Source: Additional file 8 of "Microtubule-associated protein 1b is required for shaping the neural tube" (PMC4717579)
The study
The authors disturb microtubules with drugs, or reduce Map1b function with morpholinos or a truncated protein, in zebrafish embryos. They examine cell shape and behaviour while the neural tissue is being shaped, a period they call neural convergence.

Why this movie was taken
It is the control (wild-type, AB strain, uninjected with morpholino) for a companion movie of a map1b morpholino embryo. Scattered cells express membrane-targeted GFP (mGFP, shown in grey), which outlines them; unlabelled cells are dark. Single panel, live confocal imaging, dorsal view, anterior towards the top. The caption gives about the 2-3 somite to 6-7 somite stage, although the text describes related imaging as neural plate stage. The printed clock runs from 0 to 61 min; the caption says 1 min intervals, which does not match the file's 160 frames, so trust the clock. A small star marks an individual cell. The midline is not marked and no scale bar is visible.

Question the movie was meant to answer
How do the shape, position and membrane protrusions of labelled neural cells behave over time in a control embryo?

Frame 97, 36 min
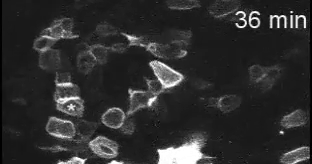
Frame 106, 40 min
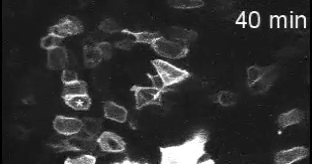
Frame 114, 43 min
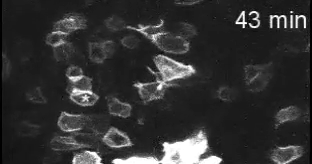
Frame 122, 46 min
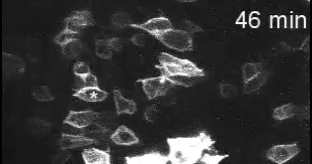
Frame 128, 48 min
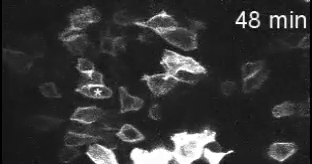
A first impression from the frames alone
Late narrowing concentrates across the presumed midline instead of being graded evenly. Seen: by eye, the gap between the brightest cell and the obliquely lined opposite-flank cell roughly halves from 36 to 61 min. The gap between the starred and brightest cells shrinks by only about a fifth in the same time. Before 36 min the two gaps shrank by more similar fractions. This qualifies my summary's claim that speeds are graded smoothly. Inference: the closing gap is where small labelled cells vanish, so a narrow line of tissue loss may draw both flanks inward, in addition to or instead of each flank crawling uniformly. Shared drift cannot produce a change in relative distance, but tissue curvature could foreshorten it.

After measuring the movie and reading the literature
Neural tissue narrows mostly in one strip
As the fish neural plate narrows, two flanks of cells slide together with little change while most of the shortening falls in one strip where labelled cells shrink and vanish, which fits the known sinking of cells at the midline although the paper's own figure panels disagree about where the midline is.

What is missing comes first: there is no depth information and no independent midline, so neither internalisation nor a true strain map can be tested on this file.

During early neurulation the zebrafish neural plate narrows as cells move in from both sides. The first reader thought late narrowing concentrates between two cells on either side of the midline. The measurement holds. Between 36 and 61 min the bright-oblique gap falls from 99 to 50 px and the starred-bright gap from 94 to 75. Three of three short spans across the strip shrink 43-49%, though all share the oblique cell. Two within-flank pairs barely change (-4%, +3%); pairs approaching the strip lose 16-22%; one tiny flank pair reads -36%, within error. Eleven cells give a sigmoid of speed: two plateaus and a broad step.

Five of five labelled cells picked in the strip at the start are gone by 61 min by eye; three have clean area loss. Eleven tracked flank cells persist, but were chosen for being trackable, and two shrink 17-22%. Additional file 9 repeats the layout over 0-25 min: four of four spanning pairs shrink 30-38%, four of four left-hand pairs 2-23%.

'Late' needs tempering. The early straight line predicts a gap of 64 px at the end, against 50 seen. Most of the apparent switch is steady closing over a shrinking gap, with modest real acceleration.

The midline is contested within the paper. Fig. 8a draws it left of the starred cell, yet the starred cell does not approach that line (35, 46, 48 px). Fig. 8b shows what looks like the same cell's path, mirrored, running toward the midline; un-mirrored, the midline lies to the right, the side of the closing strip. The drawn distance may be schematic. I favour a medial strip (about 70%) over a lateral one (about 20%). Whether cell loss pulls the flanks is untested.

This movie should not be used as a control until its label is resolved: the caption says wild type, but Fig. 8a labels these frames 'map1b MO1' and uses Additional file 9 as 'Control'.

The paper does not report the pattern; its crop cuts the gap away. It is already established elsewhere: medial cells lose surface and leave the plane while lateral cells keep converging (PMC6372647), mostly in the midline zone at fairly constant speed (PMC12509490), with compaction centred on the dorsal midline (PMC8481280). What remains is a cell-level illustration in two embryos and a labelling problem worth flagging.

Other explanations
1. Fig. 8a's line is right and the strip is lateral (plate border or fold tilting out of plane), about 20%. For: the drawn line; elongated cells abutting it in the Control row; stacked, transversely elongated cells near the starred cell look keel-like. Against: the starred cell does not approach that line, and the mirrored trace in Fig. 8b puts the midline on the other side.
2. Geometry (curvature or folding foreshortens the gap, or cells drop out of focus), about 10% as the sole cause, likely a contributor. For: one projected view, no depth; dim cells elsewhere also blur. Against: oblique-R_mid spacing does not shrink (+3%, one pair only).
3. Drift or frame artefact, under 1%: shared drift cannot alter gaps; no repeated frames.
4. Pull by cell loss versus active crawling: cannot be separated here.
5. Morpholino effect: Fig. 8a labels this embryo 'map1b MO1'. The pattern occurs in both embryos whichever is the morphant, n = 1 each, so no genotype comparison is possible.

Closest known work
Nearest: PMC6372647 (opened, passages read): wild-type hindbrain 'conveyor belt'; medial cells lose about 50% of dorsal profile in 60 min and leave the imaging plane, lateral profiles stay constant, lateral cells are faster than medial after 11 hpf. Same pattern; differs in having an independent midline and transverse views.
PMC12509490 (opened): about 25% mediolateral reduction, about 30% of cohort cells internalising, most in the midline zone, fairly constant speed about 1 um/min.
PMC8481280 (opened): strain maps with mediolateral compaction centralised along the dorsal midline and less compacted or expanding flanks; coarser and slightly earlier.
PMC7846805 (opened): forebrain medial cells reduce surface, lateral do not, 2-4 somites. PMC4022452 (opened): coordinated convergence, no strain map in passages read.
Left as new: nothing beyond these cell-pair numbers, plus the labelling and midline inconsistencies in the source paper.

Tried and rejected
Template tracks of the bright and oblique cells slid off target and were replaced by segmentation; early oblique segmentation (frames 1-19) caught another cell and was replaced by hand positions. Dim far-left cells tried as an opposite flank: gap to the starred cell falls only from about 49 to 42 px, so no strong convergence at the Fig. 8a line. A real late switch was not supported: straight-line extrapolation explains most of it. Automatic area tracks of z1 and z5 jumped to neighbours and are not used. The midline distance in Fig. 8b was not used as a measurement, only its side.

